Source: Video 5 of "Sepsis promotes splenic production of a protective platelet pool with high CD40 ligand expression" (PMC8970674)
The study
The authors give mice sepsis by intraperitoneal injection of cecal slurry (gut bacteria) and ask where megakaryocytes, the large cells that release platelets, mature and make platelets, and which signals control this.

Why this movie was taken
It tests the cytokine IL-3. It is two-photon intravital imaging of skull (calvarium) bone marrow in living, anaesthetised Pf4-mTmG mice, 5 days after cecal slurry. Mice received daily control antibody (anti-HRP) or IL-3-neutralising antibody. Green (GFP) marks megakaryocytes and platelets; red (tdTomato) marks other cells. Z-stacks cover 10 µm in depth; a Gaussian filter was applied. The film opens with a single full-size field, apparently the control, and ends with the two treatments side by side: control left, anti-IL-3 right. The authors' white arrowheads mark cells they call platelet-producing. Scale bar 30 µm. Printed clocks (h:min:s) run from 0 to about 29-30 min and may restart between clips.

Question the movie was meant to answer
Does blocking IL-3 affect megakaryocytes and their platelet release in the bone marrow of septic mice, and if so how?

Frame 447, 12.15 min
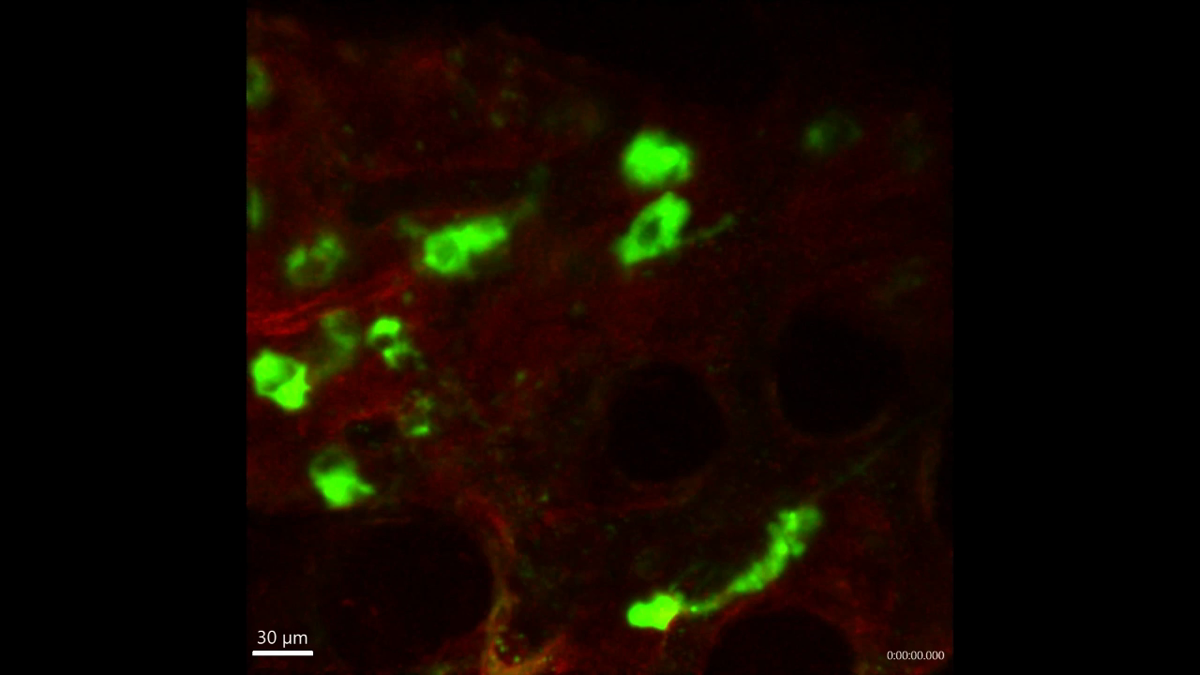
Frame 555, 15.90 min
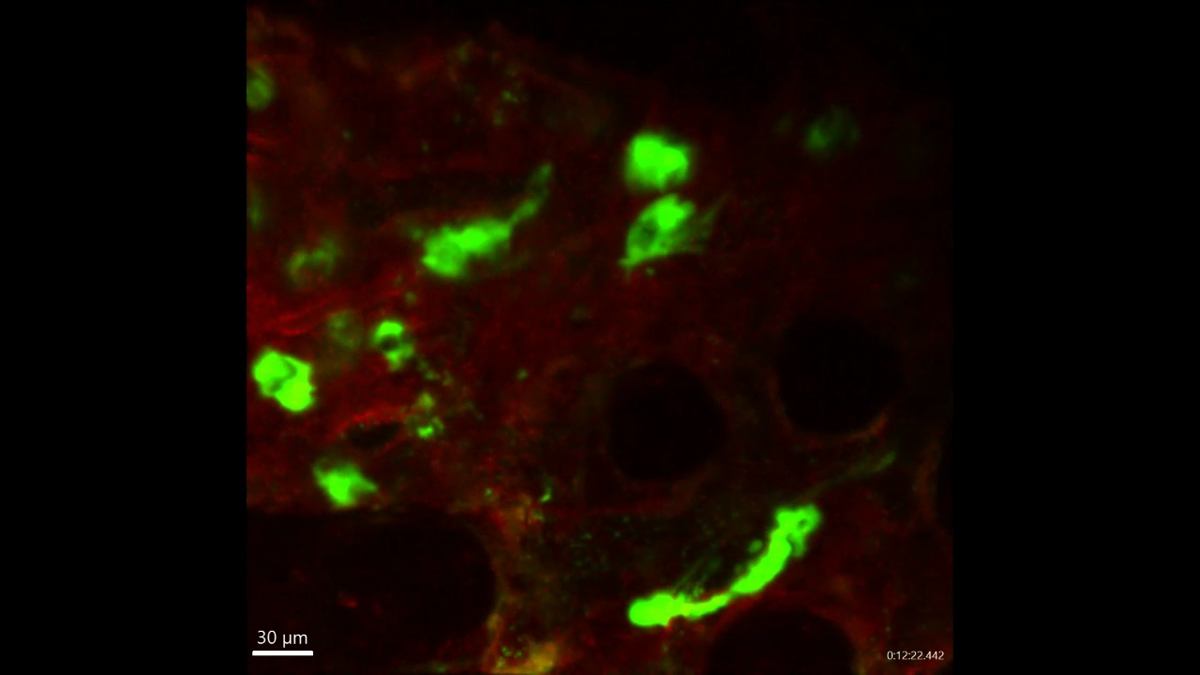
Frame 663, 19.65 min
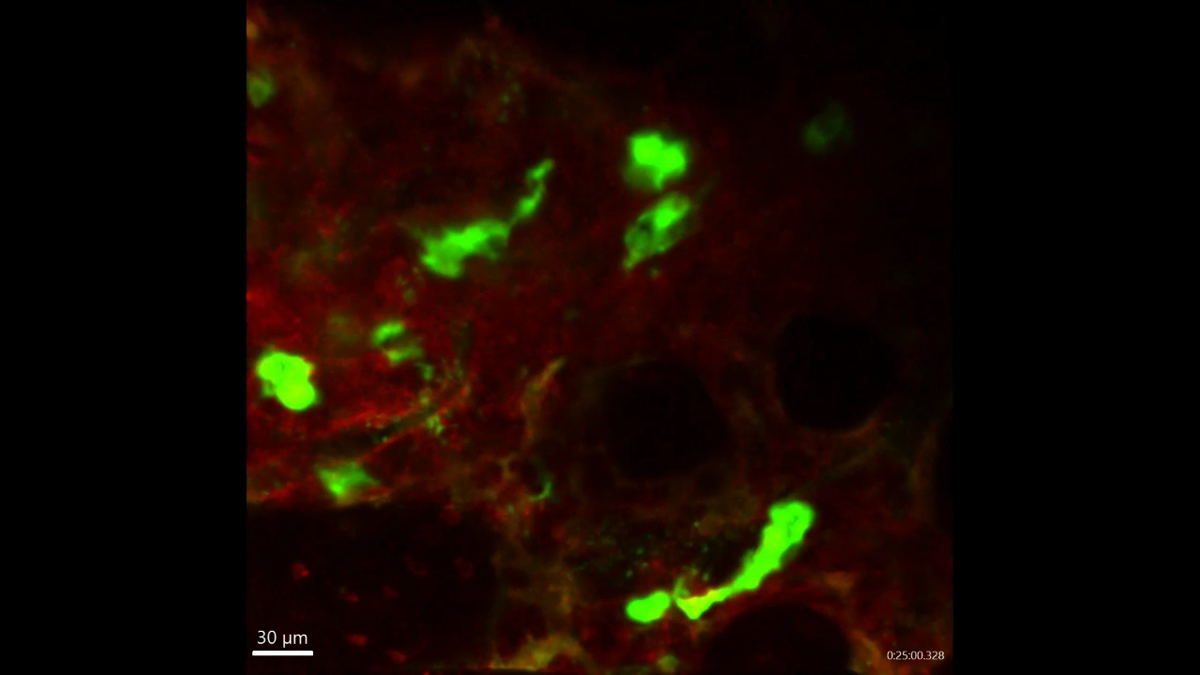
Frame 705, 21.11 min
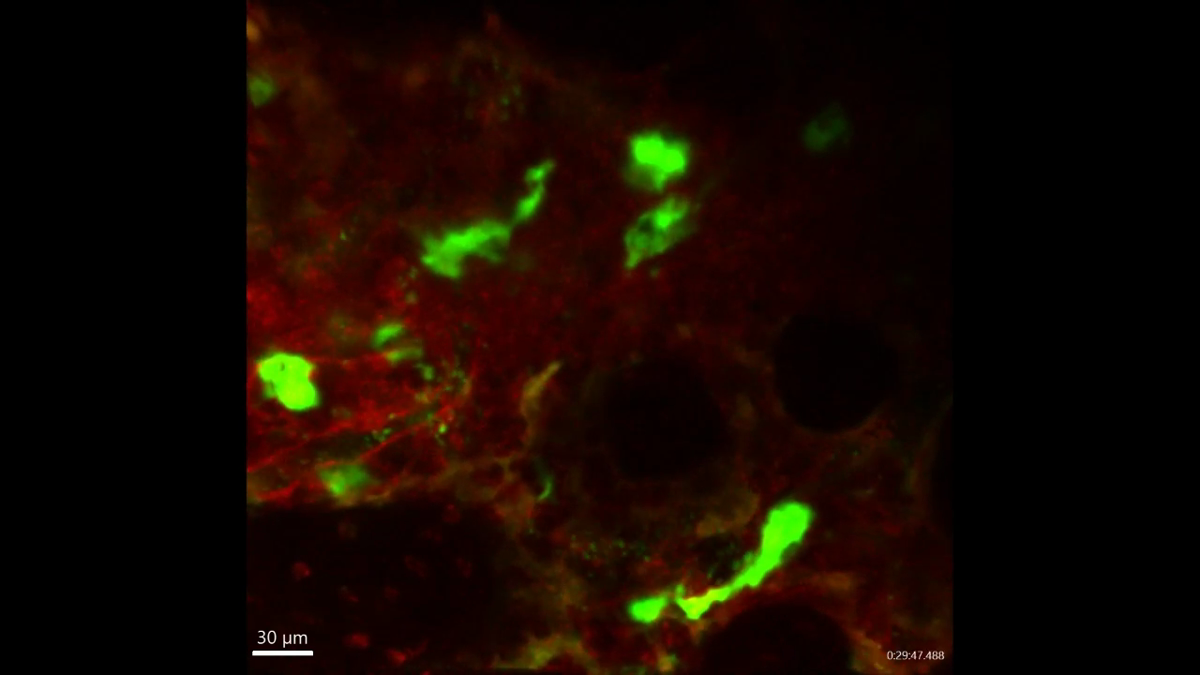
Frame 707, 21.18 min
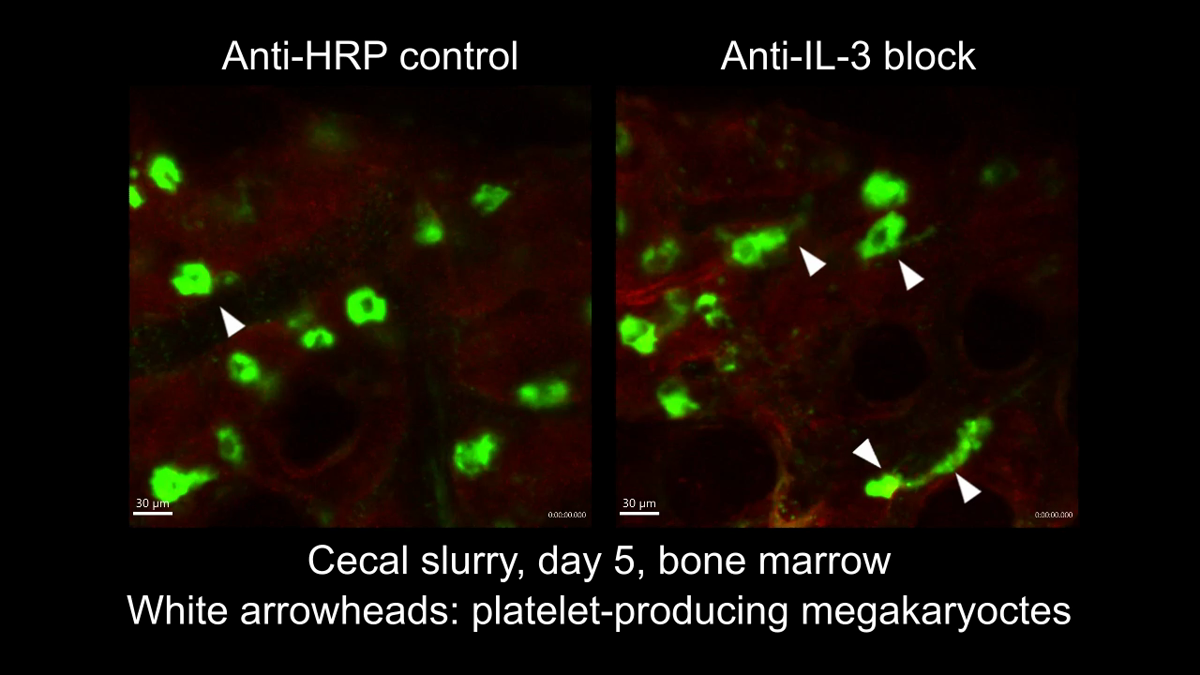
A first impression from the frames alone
One megakaryocyte sends three successive bulb-ended or rounded pieces down the same path within about 20 minutes. A stalked bulb reaches about 75 µm by 8:45 on the printed clock and is lost by about 9:07. A rounded bud separates by about 16:29. A tethered elongated swelling follows from about 17:00, first creeping and then moving faster until it fades near 23:30. Earlier intravital work describes proplatelets and thick protrusions, but serial reuse of one route by pieces of different shape is less familiar. It suggests one exit site that is reloaded every several minutes. The creep-then-speed-up of the tethered piece could mark its tether giving way under flow. Origin and final release are inferred, because the pieces could also leave the 10 µm slice.

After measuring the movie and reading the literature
Three platelet-forming pieces, at least two starting points
Beside one elongated green structure in the skull marrow of a septic mouse given IL-3-blocking antibody, three bright pieces moved the same way within about 24 minutes: two along nearly the same line, and one from a different spot on the side that joined that line only later.

What cannot be tested comes first. Release, blood flow and whether this is one cell all need raw stacks, a thicker volume and vessel labels, which the files do not hold. The evidence is 1 structure in 1 field of 1 mouse.

Along the lower edge of the anti-IL-3 field lies a saturated green structure: a compact body joined by a neck to a thick arm. The first reader saw three pieces leave the compact body down one path. All three pieces are real. Two of three keep to one line; one starts elsewhere.

The first is a bulb on a thin stalk, moving from 37 to about 85 µm from the compact body over frames 483-527, at 7 and later 13 µm/min (scale corrected). Its stalk is continuous to frame 523, then beads. The third, a tethered swelling, runs within 1-4 µm of that line over frames 591-651, first at 1.3 and, after about 19.9 min, at 5.0 µm/min. The second differs: it appears at about frame 535 against the side of the arm, some 48 µm from the compact body, brightens there for about ten minutes and stands clear by 16:29. Until then it is 8-11 µm from the other two tracks. Afterwards it converges, passing 1-4 µm from the third piece's track and 5-6 µm from the first's. So the data suggest different starting points with a partly shared outgoing path, not one reloaded exit for all three. For pieces one and three a shared root remains possible, but parallel strands leave it unproven.

Only the bud was seen to separate. A faint blob at the arm's end from frame 453 and two downstream swellings (frames 531-557 and 619-647) make "three" an undercount or show pieces re-entering the slice. The neck notch, and the authors' two arrowheads, leave room for two cells.

The third piece's speed-up is measurable, but 3 of 3 pieces accelerate, so it is not evidence of a failing tether.

Drift of about 1 µm, repeats and splices do not explain the motion. A neighbouring cell extended and lost stalks twice from one flank. None of three other films showed the sequence, but they were inspected coarsely.

Fig. 4H marks this structure and Fig. 4I counts such cells; the parts of the paper and supplement viewed do not describe the sequence. PMC6211653 already reports several uncoordinated extensions and a detached fragment in calvarium marrow, and PMC10572188 reports buds and proplatelets in the same reporter in embryos. What is left is the timing and geometry of one more example. It says nothing about IL-3.

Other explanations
(a) One exit site reloaded for all three pieces: about 10%. For: the bud's later track converges to within 1.1-3.8 µm of the third piece's. Against: it is first seen beside the arm, about 48 µm from the compact body, and is 8-11 µm off the line until it separates. A narrower version, one site used by pieces 1 and 3 only (2 of 3), is about 35%; it is compatible with the best explanation, and parallel strands mean a shared line need not mean a shared root.
(b) Attached extensions waving or crossing the focal plane, with no release: about 20%. For: gradual fading, 10 µm slice, a downstream strand from frame 447, and a downstream swelling at 531-557 beginning as the first bulb fades. Against: the bud separates in plane and the first stalk breaks into beads.
(c) Pieces from upstream or another cell: about 5% for upstream; all 3 are first seen beside or tethered to the structure. Whether the structure itself is two cells is open.
(d) Speed-up marks a failing tether: about 15%, not exclusive with the others. The other 2 pieces also speed up (7.4 to 12.8; 1.5 to 6.4 µm/min) and the third still trails a strand after its break point. Faster flow or elongation is equally possible and untested.
(e) Drift, repeated frames, splice: excluded.
(f) Effect of IL-3 blockade: cannot be told from one field.

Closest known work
Nearest, opened in passages: PMC6211653, intravital calvarium imaging of a megakaryocyte with two extensions in one sinusoid that protrude and retract without coordination over 20 min, plus a detached large protrusion. Same: several extensions from one cell, large pieces, minutes. Differs: no successive pieces along one line in the passages read. Left as new: only the timing and geometry of this single example.
PMC10572188 (opened in passages): same Pf4-mTmG reporter in embryos, bud and proplatelet release both counted. Differs: embryonic, no serial timing from one cell in the passages read.
PMC5884538 (opened in passages): engineered vessels with proplatelets, blebs and large fragments. Differs: in vitro.
PMC4761988 (abstract only): anchored megakaryocytes elongate and rupture under shear, in vitro.
PMC5663284 (identifier recalled from memory as the lung platelet paper): not available. Junt 2007: seen only as a citation, and it may already show serial release.

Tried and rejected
One shared origin for all three pieces: not supported (1 of 3 starts beside the arm). Fully separate routes: also not supported, because the bud's track converges after separation; my first version left this out. Speed-up as specific evidence of tether failure: rejected, 3 of 3 pieces accelerate. Drift, repeats, splices: rejected. Linking lost pieces to downstream swellings: unresolved. The first downstream swelling starts near where the first bulb fades, so that bulb may not have been lost at 9:07; the second appears at frame 619 while the bud is still faintly visible, so it is probably not the bud. First scale (0.638 µm/px) came from a clipped bar and was corrected. Tracks used hand-placed guides refined to local peaks, which limits the distances to a few micrometres, and the AIC ignores autocorrelation. No tool calls remained for further tests.

